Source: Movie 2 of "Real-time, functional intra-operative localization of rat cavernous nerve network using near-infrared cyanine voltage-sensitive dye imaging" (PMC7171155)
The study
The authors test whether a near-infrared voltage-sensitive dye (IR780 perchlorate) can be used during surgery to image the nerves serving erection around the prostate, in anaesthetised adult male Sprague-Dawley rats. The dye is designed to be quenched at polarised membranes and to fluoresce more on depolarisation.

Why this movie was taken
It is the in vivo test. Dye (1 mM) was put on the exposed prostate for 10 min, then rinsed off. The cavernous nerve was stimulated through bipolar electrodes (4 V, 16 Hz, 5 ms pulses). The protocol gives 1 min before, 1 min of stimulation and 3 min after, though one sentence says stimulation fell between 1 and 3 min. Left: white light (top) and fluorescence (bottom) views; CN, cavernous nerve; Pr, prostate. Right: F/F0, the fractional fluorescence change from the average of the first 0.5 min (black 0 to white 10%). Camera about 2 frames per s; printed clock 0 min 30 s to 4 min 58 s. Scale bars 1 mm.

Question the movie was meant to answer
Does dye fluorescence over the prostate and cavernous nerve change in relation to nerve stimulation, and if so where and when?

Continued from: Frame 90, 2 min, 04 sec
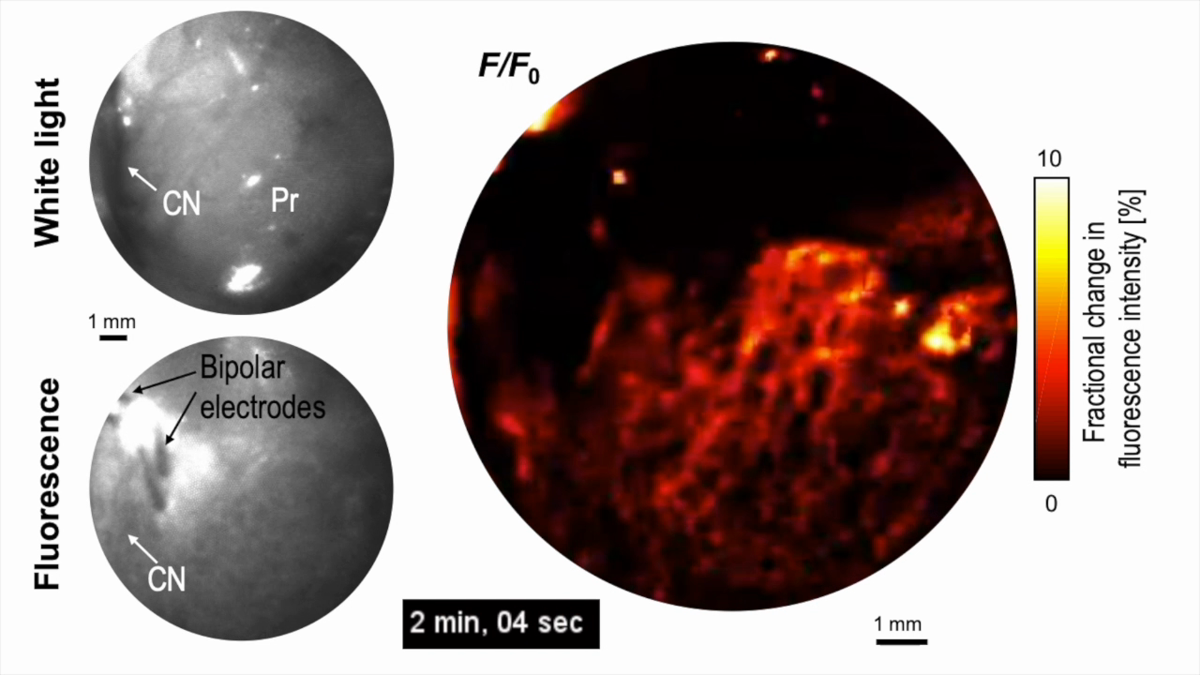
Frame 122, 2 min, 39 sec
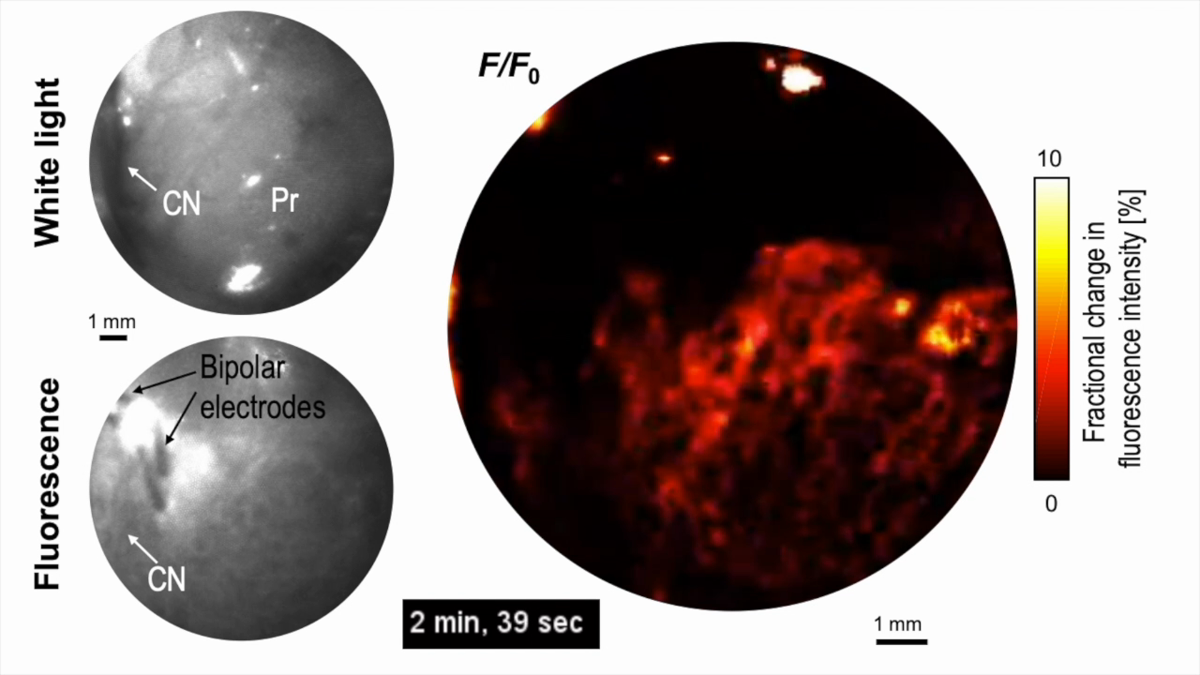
The prostate finishes sliding back within about 10 s of the end of stimulation. As it settles, the gland facing the nerve and electrodes briefly brightens by up to about 1%, peaks near 2 min 16 s and fades again. Smooth muscle relaxing could carry stained tissue back this way; direct axonal firing could not, because the driven impulses have ended. A sideways displacement of about 30 µm or more remains, and the new strands and gaps then keep their places, so the gland settles into a position different from its resting one.

The cavernous nerve's last streaks fade from about 2–3% to 1% or less, with some wavering. Repolarising axons would requench the dye, but raw signal along the nerve continues below its pre-stimulus level, so this is not simply a return to rest; dye loss or altered geometry must contribute. The gland bordering the electrode zone slips from about 5% to 3% in its brighter strands, the dim band beyond it nearly disappears, and a third of the gland is now at the floor. The saturated patch growing at the edge, over reflective tissue, is probably glare.

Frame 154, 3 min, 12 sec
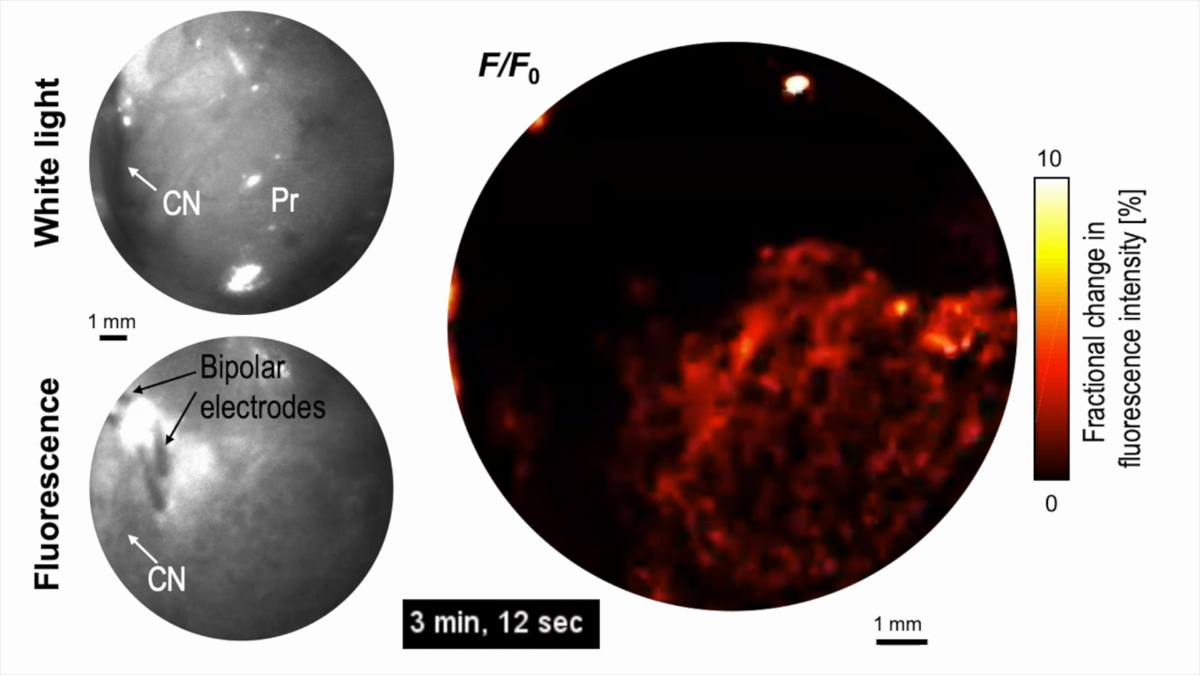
The prostate continues a slow decline more than a minute after stimulation, while the cavernous nerve stays quiet, with only traces at or below about 1%. The gland bordering the electrode zone eases from about 3% to 2% in its strands, and the patch on its nerve-facing side fades almost to zero. The gland's mean is near 0.7–0.8%, about its level just before stimulation.

The mesh dims without rearranging: its gaps and strands keep their places for over 30 s. The larger reorganisation was therefore confined to stimulation and the seconds after it, which suggests that stimulation moved the gland, probably through smooth muscle, although current spreading directly to muscle could do the same. The fixed residue could be incompletely relaxed muscle or displaced stained tissue. The fall, about 0.6% in half a minute, is no faster than resting drift, so dye loss could explain most of it. The part of the gland farthest from the electrodes rises slightly, however, so the loss is not uniform. Around the electrodes, the map shows only the floor, but raw fluorescence keeps falling rather than recovering, to about 15% below the start.

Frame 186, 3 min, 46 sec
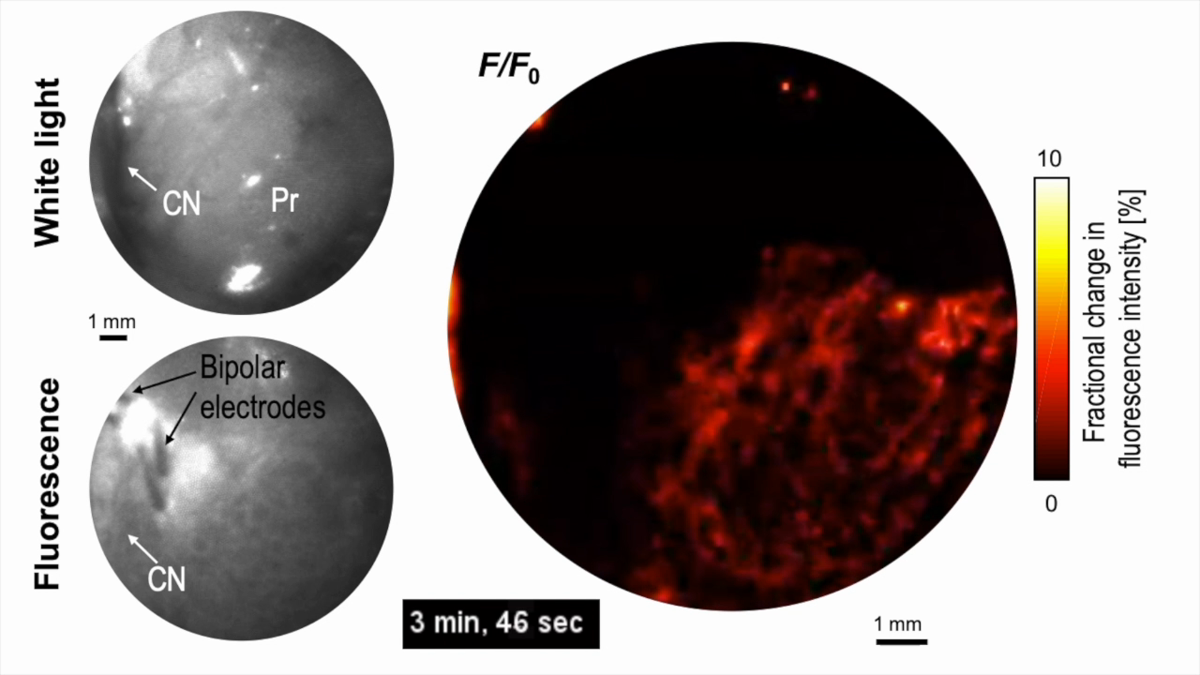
The prostate keeps losing signal at about the same slow pace, and the cavernous nerve stays quiet with only faint traces. Over 34 s the strands bordering the electrode zone fall from about 2% to 1.4%, and the proportion of the gland at the scale's floor grows from about 30% to 37%. Far from the electrodes the change is small: the far margin keeps patches near 3%, and the most distant part of the gland still edges upward.

Nothing in this decline looks like a new nerve event, because it is steady, runs deepest near the electrodes and leaves the mesh in place. Raw fluorescence beside the electrodes drops by a further 3% and along the gland's border by about 2%, matching continued bleaching or dye clearance under uneven light. The gland's mean is a little below its level just before stimulation, yet the once nearly even signal is now strands beside gaps. A stable pattern of paired gains and losses fits stained tissue that settled slightly out of register, or redistributed dye, better than lasting depolarisation. Incompletely relaxed smooth muscle could still be holding the tissue there.

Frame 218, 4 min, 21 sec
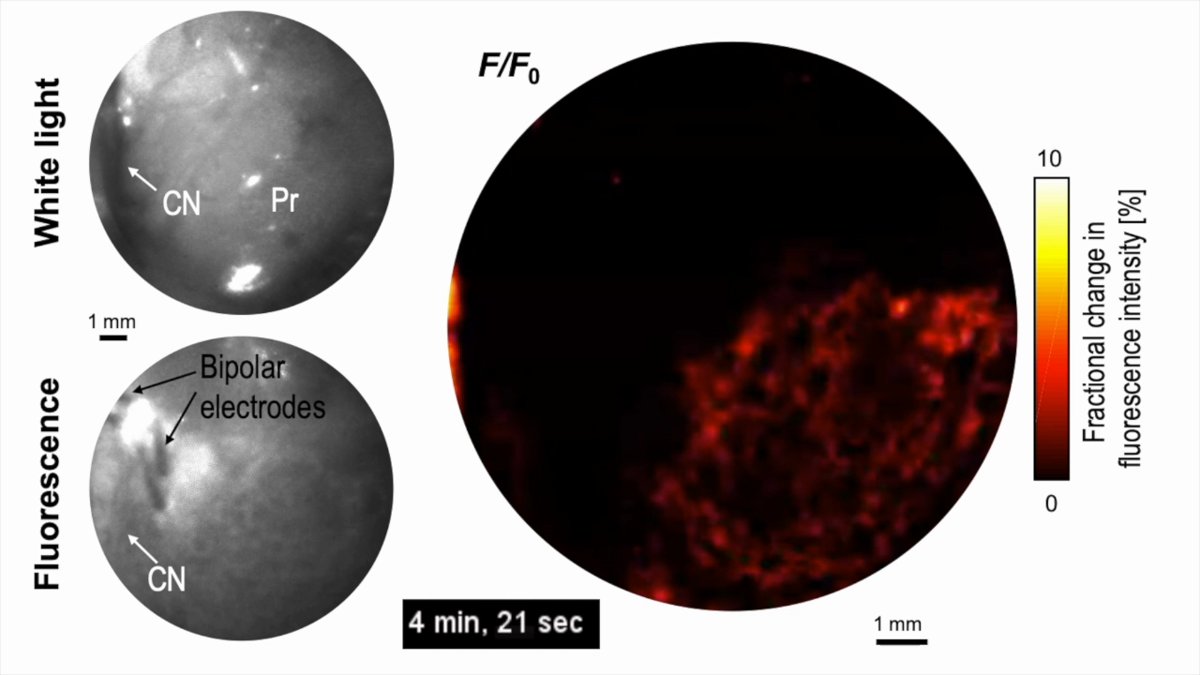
The prostate continues its steady downward drift more than two minutes after stimulation ended. Its strands slip from about 1.4% to 1%, and those bordering the electrode zone to about 0.7%. The far-margin patches ease to roughly 2.5%, and the cavernous nerve's last traces sink almost to the scale's floor.

The loss is most obvious in the gland's interior and along its border with the electrode zone, where faint tissue drops to zero and the silent area widens to cover about half of the gland. That resembles the pre-stimulus decline, which also ran deepest near the electrodes, so continuing bleaching or dye clearance is the simplest explanation. Late requenching or smooth muscle finishing its relaxation could contribute, but neither is needed.

One place runs the other way: a thin rim at the tissue's edge on the nerve's side brightens to about 5%. It lies outside the earlier nerve streaks and stays put while they vanish, so it is more likely brighter tissue slowly sliding into view than delayed firing. The main gaps and stronger strands keep their places, so the gland shows no new contraction. With the baseline still falling, a return toward zero cannot by itself be taken as membrane repolarisation.

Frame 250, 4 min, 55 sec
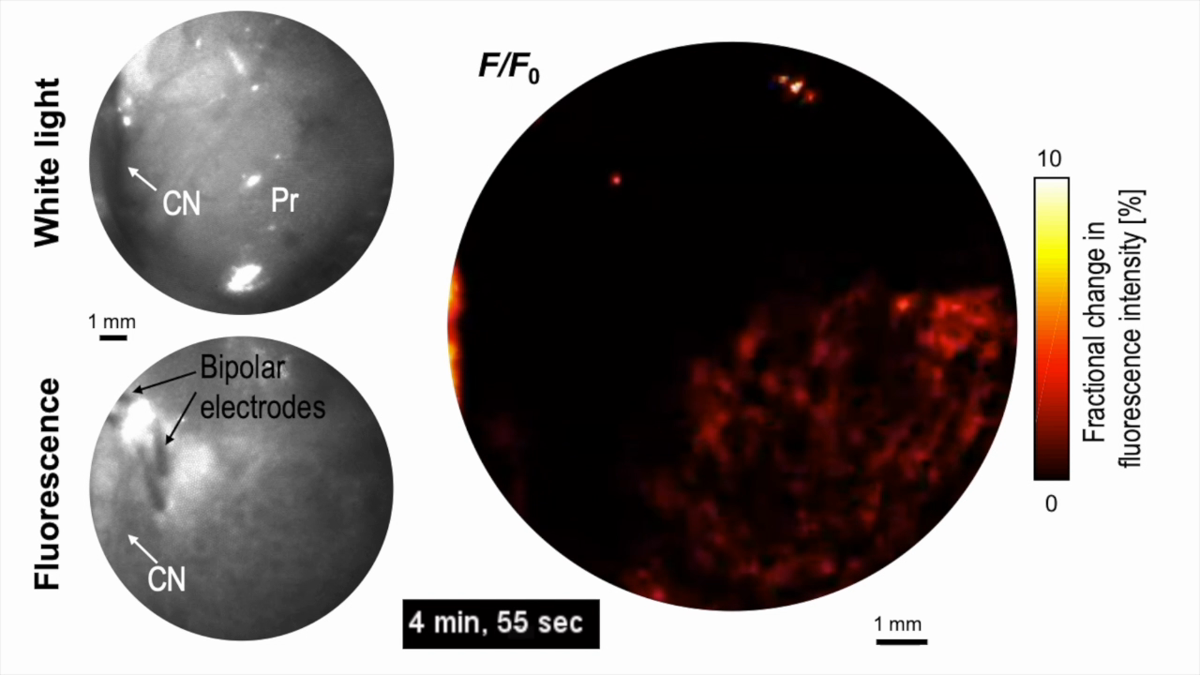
The prostate and cavernous nerve show no new activity almost three minutes after stimulation. The gland's strands slip from about 1% to 0.8%, and roughly two thirds of the gland now lies at the floor, while the far-margin patch keeps 2–3%. The nerve's earlier streaks are gone. The rim on the nerve's side of the field stays near 5%, brightest at the very edge, without spreading along the nerve, as displaced tissue would. Bright spots at the opposite edge come and go within seconds, as glare on breathing tissue might.

The gland now averages about 0.3%, less than the 0.8% just before stimulation, and raw fluorescence along its border with the electrode zone is about 8% below the start. Repolarisation alone would not take it below rest; continued dye loss or bleaching probably does, although hyperpolarisation cannot be excluded.

Over the whole movie, the best evidence for a nerve response is therefore the rise along its course at stimulus onset, not the later fall, and even that rise came with a shift of tissue and electrodes. The gland's slower, shifting pattern fits a secondary muscle response or tissue movement better than direct axonal firing.

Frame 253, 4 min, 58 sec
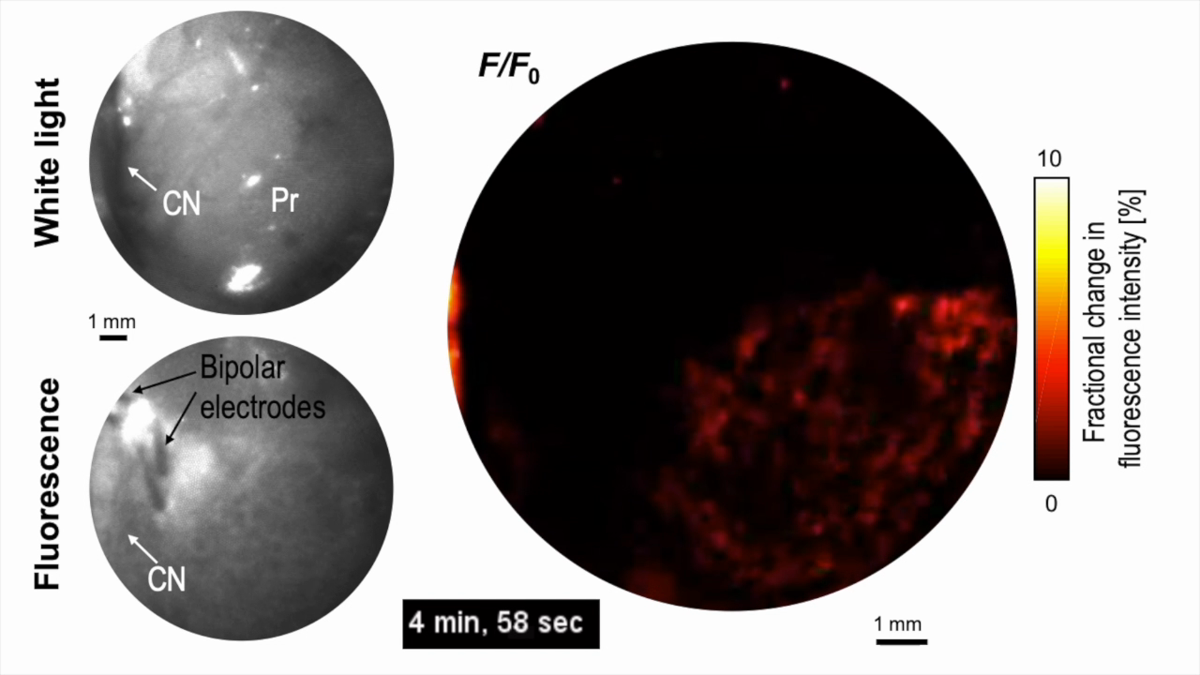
The prostate and cavernous nerve stay quiet through these last 3 s, with no change beyond moment-to-moment flicker. The gland's strands remain below about 1%, its far-margin patch stays near 2–3%, and the nerve's earlier streaks are at the scale's floor; the rim at the tissue's edge on the nerve's side keeps its raised signal. Nearly three minutes after stimulation, nothing suggests delayed firing or a new gland contraction.

Two small spots near the tissue edge, about 4 mm apart, brighten and dim together from one frame to the next while the gland between them and the strands stays dark. Such synchrony fits moving reflective tissue, perhaps with breathing, better than separate groups of cells depolarising, but a few frames about 1 s apart cannot establish a rhythm. The movie ends with the gland still patterned but mostly below its pre-stimulus level, so it does not show a clean return to rest. Slow dye loss and slight tissue displacement remain the likeliest causes, and membrane voltage cannot be separated from them here.

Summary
The cavernous nerve carries mixed autonomic fibres, increasingly unmyelinated toward the penis (PMC10744767), along the prostate. IR780 should be quenched in polarised cells and brighten as they depolarise, but at about one displayed frame per second only summed, slow changes are visible. At rest (30–57 s) nerve and gland showed no activation and held still, while F/F0 sank by about 0.5–1.3%, deepest near the electrodes, probably through bleaching or dye loss.

At 58 s to 1 min, as the clock turned red, streaks along the nerve rose to about 6–8% and the gland's mean from 0.8–0.9% to 1.5%, while electrodes, nerve and gland shifted by tens of micrometres. The nerve held until about 1 min 22 s, then faded; its main streak was at 1–2% by 1 min 50 s, before the stimulus ended. The gland's pattern reorganised mostly after 1 min 29 s, and its border with the electrode zone reached 5–6%. At offset (about 2 min) the gland slid most of the way back in about 10 s. Signal then declined steadily over most of the gland until the end, finishing below its pre-stimulus level.

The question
Partly. Signal rises along the cavernous nerve and in arcs over the prostate within about 2 s of the marked stimulus onset, which fits nerve depolarisation with gland involvement. But the tissue moves at the same moment, and the gland moves back after offset. Realigning the nerve removes only about a third of its rise, so voltage remains possible, as do stretching and changes in depth or light. The nerve fades during stimulation and the gland outlasts it, so neither brightness trace simply follows the stimulus. The map's floor hides a continuing loss, with raw fluorescence beside the electrodes ending about 24% below the start. The paper's erection film shows erection around its labelled stimulation, so nerve drive can work in this preparation, but no erection was recorded in this view, and there is no sham or nerve-block control.

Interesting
1. Stimulation was accompanied by a shift of the gland, a slow rearrangement of its ring and arcs into a mesh, and a return slide after offset. Nerve-driven smooth muscle may do this; isolated rat prostate contracts on nerve stimulation (PMC9333203). High confidence in displacement, low in its cause, since the electrode shafts moved too. Test with a voltage-insensitive reference dye, separately anchored electrodes, and ganglionic, muscarinic, purinergic or α1-adrenergic block.

2. The nerve's signal weakened after about 20 s of stimulation and was mostly gone before it ended. Axons may have repolarised through the sodium–potassium pump or stopped conducting, but the nerve's strip was sliding back at the same time, and dye loss continued. Low confidence. Test by recording compound action potentials and intracavernous pressure alongside imaging, at several frequencies and with unstimulated bleaching controls.

3. Tissue beside the electrodes lost signal quickly from 58 s, about 11% below the start by 1 min 22 s, held there during stimulation, rose by about 1% just after offset and then fell steadily. Displacement by a twitch or the electrodes seems likeliest for the first phase, and bleaching or dye clearance for the last. Moderate confidence. Test with a signed scale, reversed polarity, sham electrodes, and tetrodotoxin or muscle relaxants.

